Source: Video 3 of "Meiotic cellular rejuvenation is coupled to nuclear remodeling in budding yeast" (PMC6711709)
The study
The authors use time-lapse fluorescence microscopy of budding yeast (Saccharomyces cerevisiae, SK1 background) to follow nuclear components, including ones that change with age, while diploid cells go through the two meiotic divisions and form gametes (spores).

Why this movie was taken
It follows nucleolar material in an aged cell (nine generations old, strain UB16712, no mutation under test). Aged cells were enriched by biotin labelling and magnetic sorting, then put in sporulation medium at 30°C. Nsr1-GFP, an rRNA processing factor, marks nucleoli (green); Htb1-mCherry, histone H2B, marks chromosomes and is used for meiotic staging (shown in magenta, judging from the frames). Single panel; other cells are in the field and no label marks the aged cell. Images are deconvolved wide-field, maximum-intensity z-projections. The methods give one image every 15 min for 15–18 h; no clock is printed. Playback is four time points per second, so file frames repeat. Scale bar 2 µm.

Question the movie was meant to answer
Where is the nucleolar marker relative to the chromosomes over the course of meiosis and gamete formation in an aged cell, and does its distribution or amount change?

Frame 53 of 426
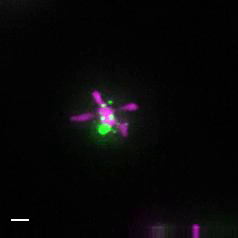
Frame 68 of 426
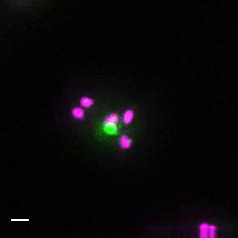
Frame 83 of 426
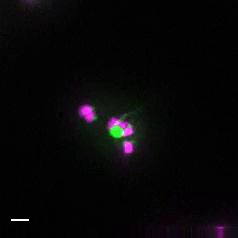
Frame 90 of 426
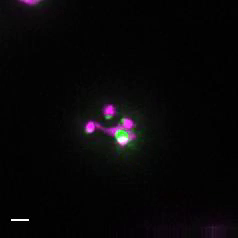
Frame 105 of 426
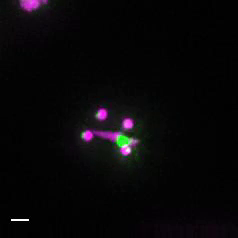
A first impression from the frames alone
Histone-marked material is left outside all four gamete nuclei together with the old nucleolus. At anaphase II a bright central Htb1 mass stays behind while four lobes leave. It shrinks but never empties into them, then spreads as a rim and a wedge around the Nsr1 body until destruction. Clean segregation into four nuclei should leave little chromatin behind. Old mothers are known to accumulate extrachromosomal rDNA circles, so these are a plausible identity. A missegregated chromosome or free histone would look the same.

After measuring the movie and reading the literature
Old yeast discard histone-marked material alongside the old nucleolus
In this one old yeast cell a sizeable clump of histone-marked material was left outside all four spore nuclei beside the discarded nucleolus and destroyed with it; the source paper already reports this as probable rDNA circles, but here one piece broke off and sat apart from the nucleolar marker.

The histone remnant is real, but its identity is untested in this cell: there is no DNA dye, rDNA tag, envelope marker or spore genotype.

When this aged yeast cell enters anaphase II, four lobes of Htb1-marked chromatin leave a bright central mass beside the large Nsr1 body. The mass holds about 39% of displayed Htb1 shortly after onset and 26% one time point later, as the lobes gain signal. So it does partly feed the nuclei, contrary to the first reader, and then stops. Until about 330 min after onset, roughly 26-35% of displayed Htb1 lies outside the four nuclei; clipping and projection make this approximate. It moves around the Nsr1 body as a rim, then a wedge, and is gone one time point later while the nuclei keep their signal. It was lost, not inherited.

The rim is not colour bleed: a simulated green disc and the neighbouring cell's isolated Nsr1 body give far less false signal, and the published single-channel panel shows the same shapes.

Counting the movies, excluded histone appears in 2 of 3 aged cells and 0 of 1 young cell. In the second aged cell it sits on the tagged rDNA, at 9-19% of the total. A further nine-generation cell, shown as a figure, has no obvious remnant. Age alone therefore does not predict it.

The source paper already reports this. It says a portion of H2B is sequestered from gamete nuclei, mainly in aged cells and always with sequestered nucleoli, and proposes that rDNA circles are assembled into chromatin. Figure 2B is this very cell. The rDNA-circle reading is the best explanation for the bulk, by inference from the tagged strain. A missegregated chromosome or free histone remains possible.

One detail goes beyond the passages read. The excluded histone is in two pieces. A strand joins one gamete nucleus to the remnant at f90-116 and then parts, leaving a fragment with 8-10% of displayed Htb1 on the far side from the Nsr1 body. Its Nsr1 is lower than in every cleanly segmented gamete nucleus at 13 of 13 time points, though not zero. It disappears with everything else. That is awkward for 'always co-localized', but it is one cell. A lobe of the same compartment cut off between growing spores is the simplest account; a chromosome XII bridge or fragment would look the same, and linear chromosome XII pieces are known in ageing mitotic yeast. Tagging rDNA, chromosome XII arms and the nuclear envelope in aged cells, and genotyping spores, would decide.

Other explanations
1. Missegregated chromosome or chromosome XII fragment: about 12% as main content, about 25% for the strand and fragment. For: a strand links one gamete nucleus to the mass at 4 time points and then parts; the fragment is poor in Nsr1; aged mitotic yeast can amplify linear ChrXIIr fragments. Against: four similar nuclei after lysis (22-25k), though this cannot detect loss of one chromosome of 16. Missing: chromosome tag, genotyping.

2. Free histone in the compartment: about 13%. For: histone signal does not prove DNA. Against: 0 of 2 for the aggregate-bearing aged cell and the young cell; strand and compact shapes; coincidence with rDNA repeats in Video 2. Missing: DNA dye.

3. Display bleed or colour compression: under 3%. Against: simulation and neighbouring Nsr1 body, the published single-channel Htb1 panel showing both pieces, and the fragment being green-poor.

4. Another cell's nucleus projected over this one: under 2%. Against: both pieces come from the central mass and vanish with the Nsr1 body at one time point.

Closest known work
PMC6711709 (opened; source) is the nearest: same cell, same excluded H2B, same rDNA-circle reading. Left as new: the strand to one gamete nucleus and the Nsr1-poor second piece (1 cell), which the passages read do not describe and which sit awkwardly with 'always co-localized'.
PMC7529410 (opened by keyword): the excluded compartment (GUNC) with nucleoporins, Hta1-mApple for staging; cites the source for rDNA circles. No excluded histone fragment in the passages read.
PMC10464983 (opened by keyword): linear ChrXIIr fragments in ageing mitotic yeast; candidate for non-circle chromatin, but not meiosis.
PMC10621906 (opened by keyword): net1-6cdk cells complete meiosis without anaphase I rDNA disjunction; a mutant, and meiosis I.
PMC6509349 (not opened, abstract opening only): rDNA anaphase bridges with low H2A in fission yeast; different organism and cause.

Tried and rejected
Compression bleed as the source of the rim: rejected by simulation and the neighbouring cell. Late uptake of the remnant into gamete nuclei: rejected, total falls while nuclei stay constant. 'Never empties into the lobes': partly wrong for f63-71, when nuclei gain about 24k. Histone exclusion in every meiosis II, or in every aged cell: rejected (0 in Videos 1 and 4; not obvious in Fig 1 supp 2). A calibrated histone or DNA fraction: not possible because of clipping and projection. Video 14 as a control: not usable. An earlier draft gave Video 2 as 9-17%; with the extra small pieces counted it is 9-19%. Literature searches found nothing closer than the source, within openly licensed titles and abstracts.

